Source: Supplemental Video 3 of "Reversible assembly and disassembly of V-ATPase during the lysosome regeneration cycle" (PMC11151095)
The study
The authors use normal rat kidney (NRK) fibroblasts, kept continuously fed, to ask how the proton-pumping V-ATPase, made of a V1 and a membrane-embedded Vo subcomplex, is regulated on late endosomes, lysosomes and the hybrid endolysosomes they can form.

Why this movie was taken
To follow a V1 subunit in live cells not given sucrose. A clonal NRK line stably expresses V1G1-EGFP (green; V1 subunit G1, with cytosolic and membrane-bound pools). Lysosomes (terminal endocytic compartments) were preloaded with Dextran Alexa 647 (blue; 4 h uptake, 20 h chase) and late endosomes with Dextran Alexa 546 (red; 10 min uptake, 5 min chase). Time-lapse confocal microscopy. Five panels show the same field, left to right: A546, A647, V1G1, V1G1+A647, merge. The arrow marks one A546-positive late endosome. The printed clock runs from 00:00 to 17:00 (read as min:s), 35 frames, so about 30 s apart. Scale bar 5 µm.

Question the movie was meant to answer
Do the A546, A647 and V1G1-EGFP signals at the arrowed organelle change over time, and if so, when and where?

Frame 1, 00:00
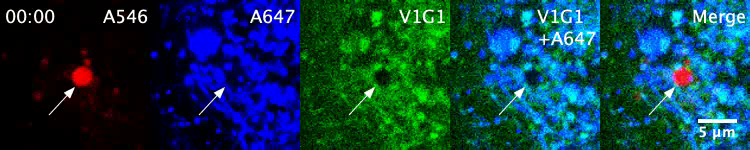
The V-ATPase acidifies endocytic organelles when its cytosolic V1 sector, which hydrolyses ATP, docks onto the membrane-embedded Vo sector, which carries protons into the lumen. V1G1 belongs to the V1 stalk, so V1G1-EGFP concentrated at a membrane suggests assembled pumps there, while the diffuse signal is largely free cytosolic V1. In these fed fibroblasts, late endosomes deliver cargo by kissing or fusing with lysosomes, forming endolysosomes, which other work identifies as the main acidic, hydrolase-active compartments. The two dextrans separate the partners: A546 has only just reached late endosomes, whereas A647 has been chased into lysosomes. The experiment asks whether the arrowed late endosome gains lysosomal content and V1, and in what order.

At the start, that endosome is a swollen, round compartment over 2 µm wide, full of A546 but with little or no A647, so it has not detectably mixed contents with a lysosome, although A647-loaded organelles crowd around it. It appears as a hole in the V1G1-EGFP haze: its lumen excludes cytosolic V1, and the lack of a bright rim suggests its membrane carries little V1. Many A647 compartments nearby are V1G1-rich, but unevenly so, suggesting that V1 recruitment varies between individual lysosomal organelles.

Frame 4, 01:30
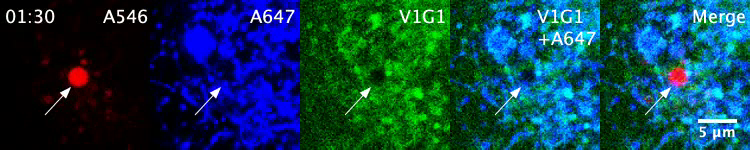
The arrowed late endosome has lysosomes within reach but has not clearly merged with one: over 90 s it keeps its size and A546 load. A647 comes and goes around its border without progressively filling the lumen, so the mixed tint there could come from closely apposed lysosomes or a brief kiss that passed little dextran. V1G1-EGFP still outlines the endosome as a dark hole with no continuous rim, slightly shallower now but within frame-to-frame variation, so detectable V1 recruitment has not begun.

The lysosomal system is far more dynamic. The large A647 compartment nearby appears drawn out into a long, thin tubule by 00:30, which is still continuous at 01:00; by 01:30 only a tapered end remains, so the tubule has retracted, detached or left focus. Such tubules are probably pulled along microtubules by motors, and in other work they help lysosomes re-form from endolysosomes. V1G1 remains patchy around this compartment, so abundant A647 alone does not predict strong V1 signal.

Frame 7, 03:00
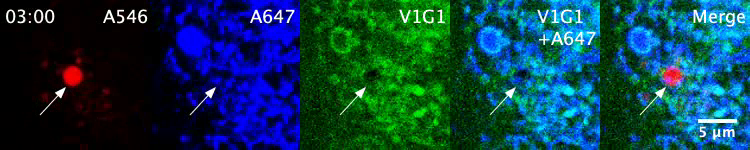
The large A647-loaded compartment next to the arrowed endosome now shows what V1 on a limiting membrane looks like. Its V1G1-EGFP, patchy at 01:30, resolves into an arc at 02:00 and a nearly complete rim around a dimmer lumen by 02:30 to 03:00. V1 may be docking onto Vo there, raising proton-pumping capacity. However, the compartment also becomes rounder as its tapered end shortens, so a better-centred optical section could reveal V1 that was already bound. Either way, my earlier reading of this compartment as A647-rich without strong V1 no longer holds.

The arrowed late endosome offers a contrast in the same cytoplasm: it remains a V1G1-poor hole without a continuous rim, so visible V1 enrichment is local to particular organelles rather than cell-wide. It keeps its A546 and drifts with its large neighbour, still separate from it. A647 hugs its border while the centre stays comparatively poor at 02:30, favouring apposed lysosomes over substantial content mixing so far.

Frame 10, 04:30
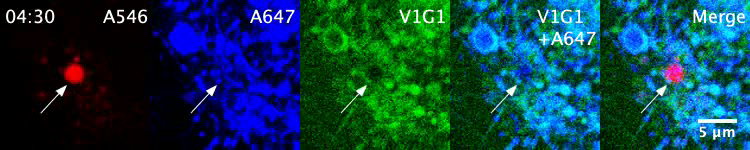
The arrowed late endosome is still only meeting lysosomes; it shows no convincing uptake of their content. A647 over its lumen is low at 03:00, slightly higher at 03:30 and clearly higher at 04:00 and 04:30, giving more overlap with A546 in the merge. That A647 is streaky, however, runs on into neighbouring lysosomes and does not trace the endosome's round outline. Dextran passed through a fusion pore should spread evenly through the fluid lumen, so lysosomes or their tubules lying just above or below are the likelier source, although a brief kiss that passed little cannot be excluded. A546 is not visibly diluted and the endosome stays about 2.5 µm wide, arguing against full fusion with a large lysosome.

V1G1-EGFP still shows a hole whose border is no richer in V1 than the cytoplasm beyond it, so crowding by lysosomes alone has not brought detectable V1 to this membrane. The large A647 compartment keeps its V1G1 rim through 04:30, so its V1 coat is maintained for at least two minutes, whether or not individual V1 sectors are exchanging.

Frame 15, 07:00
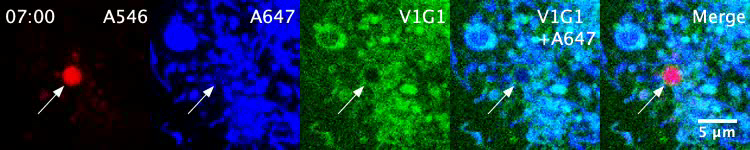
The arrowed late endosome probably begins to retain lysosomal content in this interval, and the first faint V1 appears on its membrane at the same time. At 05:00 its lumen is nearly free of A647 and at 05:30 it is little changed. At 06:00 A647 rises to a weak haze that persists at 06:30 and 07:00, spread fairly evenly across the A546-filled lumen. Dextran passed through brief kisses would spread this way, whereas a docked lysosome should give a discrete spot. The endosome keeps its size and A546, so any transfer is small.

V1G1-EGFP now stands slightly above the surrounding cytoplasm along more than half of the endosome's border, from 06:00 through 07:00, where no excess was detectable up to 05:30. This partial rim is weak, and nearby V1-rich lysosomes could contribute, but it recurs in three successive time points. Because it starts within the same 30 s step as the A647 haze, content and V1 cannot be put in order here; a fusing lysosome could bring both, or V1 could dock from the cytosol as contents mix. The large A647 compartment keeps its V1G1 rim while a side bulge, seen through 06:30, is gone by 07:00, having retracted, detached or left focus.

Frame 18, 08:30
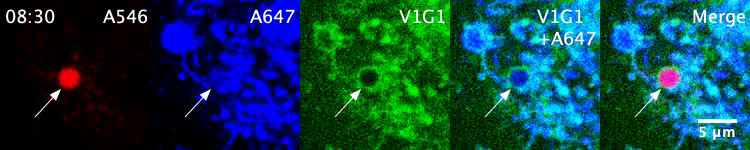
The arrowed late endosome now appears to be turning into an endolysosome: its lysosomal content and the V1 on its membrane build up together. A647 persists in its lumen at every time point and strengthens to a fairly even fill by 08:00 and 08:30, matching the A546 outline and supporting the gradual mixing proposed at 07:00. The V1G1-EGFP rim is still faint and partial at 07:30, as it has been since 06:00, becomes much clearer at 08:00 and is nearly continuous at 08:30. The two signals rise in parallel from a shared start, so the frames do not show that content transfer came before V1.

Cytosolic V1 may be docking onto Vo, or fusing lysosomes may be bringing assembled pumps. The endosome looks slightly larger and its lumen darker in V1G1, so a better-centred section could sharpen the rim; persistence will test this.

The large A647 compartment keeps V1G1 at its edge and by 08:30 extends a thin tubule toward the arrowed endosome, though no fusion between them is evident.

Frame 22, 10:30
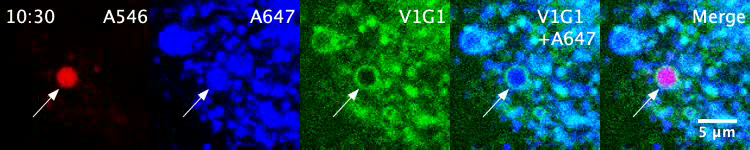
The arrowed organelle now behaves like an endolysosome: it takes up more lysosomal content and keeps V1 on its membrane. A647 filling is steady at 09:00 and, if anything, slightly lower at 09:30, then jumps to a strong, even fill at 10:00 that holds at 10:30, shifting the merge further toward the lysosomal dextran. A rise of at least 40% within about 30 s suggests a larger transfer than the earlier gradual gain, perhaps a longer-lived pore or fusion with a small lysosome; the signal is then near the display ceiling, so its full size is hidden. A bright A647 lysosome lies along one border at 09:00 and 09:30 and is no longer distinct at 10:00, making it a possible donor, although its fusion is not resolved. The organelle stays round and barely changes size, and A546 shows no drop at the jump, so a large lysosome has probably not merged fully.

The V1G1-EGFP rim passes the persistence test: fainter at 09:00, it is nearly continuous from 09:30 through 10:30, making a chance optical section less likely. V1 enrichment thus precedes this larger delivery. Docking from cytosol and import with lysosomal membrane both remain possible.

The large compartment's tubule no longer reaches toward the endosome by 09:00, so it shows no sign of being the donor.

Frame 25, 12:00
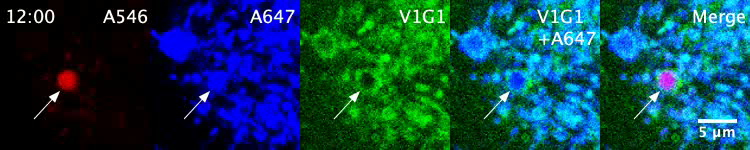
The arrowed organelle keeps its endolysosome character: mixed contents inside and V1 outside. A647 fills its lumen evenly in every time point and matches the A546 outline, so the larger delivery at 10:00 was lasting mixing, not a lysosome passing above or below. Whether still more lysosomal content arrives cannot be judged, because A647 now sits near the display ceiling and further gain would not show. A546 remains concentrated, slightly dimmer by 12:00, and the organelle does not grow, still arguing against full merger with a large lysosome.

V1G1-EGFP keeps a rim through 11:30, then looks blurred and uneven around a smaller, shallower hole at 12:00. V1 might be leaving the membrane, but the large A647 compartment's rim blurs at the same moment, so a focus shift is more likely; a lasting loss would be needed to call it disassembly.

That large compartment changes its tapered side for thin projections in other directions by 12:00, probably motor-drawn tubules, none of which reaches the arrowed organelle.

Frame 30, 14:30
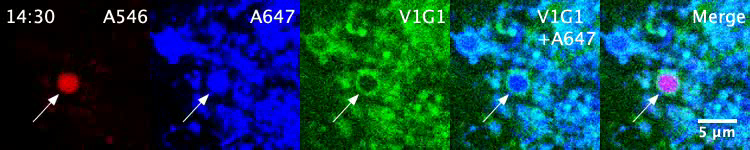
The arrowed organelle keeps V1 on its membrane, consistent with a stable endolysosome carrying assembled proton pumps. The V1G1-EGFP rim, blurred at 12:00, is back by 12:30 and stays nearly continuous through 14:30, standing out most clearly from 13:30. This rapid recovery supports a focus shift rather than V1 disassembly at 12:00. A clear rim has now been seen for about six minutes, so V1 as a population is more than a passing visitor, although individual subunits could still exchange with the cytosol.

A647 still fills the A546-containing lumen evenly and the organelle barely changes size, so no further fusion with a large lysosome is evident; smaller deliveries would be hidden because A647 is at its display ceiling. Small A647-loaded lysosomes crowd one side at 12:30 and 13:00, then are separated by a gap at 13:30 and 14:00; they may have docked or kissed, but whether they passed any content cannot be told.

The large V1G1-rimmed compartment draws out a tapered, A647-filled extension by 14:00, again without visibly joining the arrowed organelle.

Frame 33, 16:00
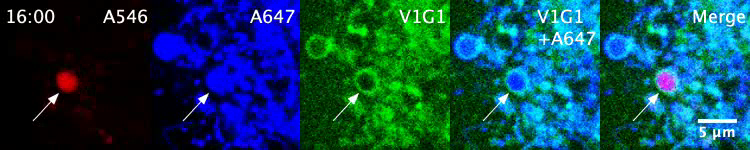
The arrowed endolysosome holds steady, with V1 retained around mixed endosomal and lysosomal contents. Its V1G1-EGFP rim is nearly continuous at every time point from 14:30 to 16:00, which extends V1's clearly visible stay to over seven minutes and makes a transient docking episode still less likely. Assembled pumps could be acidifying this lumen, but the movie reports V1 location, not pH.

A647 and A546 still fill the same round lumen without growth. Lysosomes press against its inner-cytoplasm side, and at 15:00 a V1G1- and A647-positive patch thickens one part of the rim. This is probably a docked lysosome; the patch is less distinct afterward, but the saturated A647 signal cannot show whether it fused.

The large compartment becomes a rounder body with a sharp V1G1 rim by 16:00, while its A647-filled extension remains attached as a narrower, beaded chain with a V1-rich spot where it meets the body. That may be an early step in budding off lysosomes, or separate lysosomes clustered there. Apart from its A546, the arrowed organelle now resembles this V1-rich neighbour, whereas at the start it lacked a comparable rim.

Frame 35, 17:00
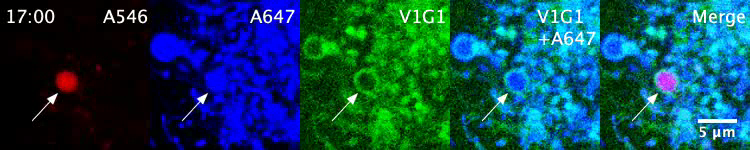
The arrowed organelle ends the movie as a stable endolysosome, with V1 on its membrane around mixed endosomal and lysosomal contents. Its V1G1-EGFP rim stays nearly continuous at 16:30 and 17:00, only slightly uneven, so a clear V1 rim has been there for about eight and a half minutes apart from the brief blur at 12:00. A647 and A546 share the same round lumen, while nearby lysosomes keep rearranging without obvious fusion.

Over the whole movie, weak A647 filling and a faint, partial V1 rim appeared together at about 06:00, both strengthened through 08:30, and a larger A647 delivery came at 10:00. V1 therefore joins as the late endosome becomes an endolysosome and is in place before most of the lysosomal dextran arrives, but at 30 s sampling neither content nor V1 can be called first. Docking of cytosolic V1 onto Vo and import of assembled pumps from lysosomal membrane both remain possible, because Vo is unlabelled. A single organelle cannot establish cause, and whether its lumen became more acidic was not measured.

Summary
V-ATPase pumps protons when cytosolic V1 sits on membrane-embedded Vo, so a V1G1-EGFP rim suggests assembled pumps. Late endosomes meet lysosomes by kissing or fusing, mixing their contents into endolysosomes [PMC5026700]. At 00:00 the arrowed late endosome held A546, little A647 and no V1 rim, although lysosomes crowded around it. A streaky A647 tint at 04:00–04:30 was gone at 05:00 and was probably overlapping lysosomes. At 06:00 a weak, fairly even A647 haze and a faint, partial V1 rim appeared together. Both strengthened, giving an even A647 fill and a nearly continuous rim by 08:30. A647 stepped up at 10:00, probably through a longer-lived pore or fusion with a small lysosome. The organelle then kept its size, mixed contents and V1 rim to 17:00, with a brief blur at 12:00, probably through focus. A large neighbouring lysosomal compartment showed a V1 rim from about 02:30 and repeatedly formed tubules.

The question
Yes, all three signals differ over time. A546 stays in the lumen throughout and dims modestly, by at least 13% because it starts at the display ceiling; fainter A546 structures dim more, so bleaching or focus could explain it as well as dilution. A647 rises in the same lumen: weak from 06:00, stronger by 08:30, and at its display ceiling from 10:00, so later gains would be hidden. V1G1-EGFP rises at the limiting membrane, not the lumen: no excess up to 05:30, faint and partial from 06:00, clear by 08:00–08:30 and retained to 17:00. The movie answers clearly that lysosomal content and V1 both arrive, and that V1 is present before the large A647 step. It does not resolve which came first, because both start within one 30 s step. It cannot distinguish V1 docking from import of assembled pumps, and shows neither cause nor pH.

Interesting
1. The organelle gains lysosomal content while staying about 2.5 µm wide. Kissing, or fusion balanced by membrane and fluid retrieval, could explain this. I am fairly sure of the stable size, less of the mechanism. A bright A647 lysosome along its border at 09:00–09:30, no longer distinct at 10:00, is a possible donor. Fast volumetric imaging with a labelled lysosomal membrane protein, at unsaturated gain, would test it.

2. The V1 rim starts with the first weak content mixing and well before the 10:00 step. Small early contacts might trigger V1 recruitment, or bring Vo. In the study's bleaching movie of sucrose-swollen endolysosomes (Movie S4), V1G1-EGFP largely returns within minutes while Voa3-EGFP does not, so V1 can join such membranes from the cytosol; that makes docking plausible here without proving it. Confidence is low to moderate from one organelle. Tagging Vo and V1 together, bleaching cytosolic V1, and repeating across many organelles would separate docking from import.

3. A small A546-positive structure sits about 2 µm from the endosome's centre, then moves to nearly 3 µm away after 07:00 and fades gradually, still traceable at about 12:30. It therefore shows no fusion with the arrowed organelle. Fading could reflect bleaching, focus or delivery of its dextran elsewhere. Confidence in the separation is fairly good, in the cause of fading low. Volumetric tracking with a bleaching control would help.

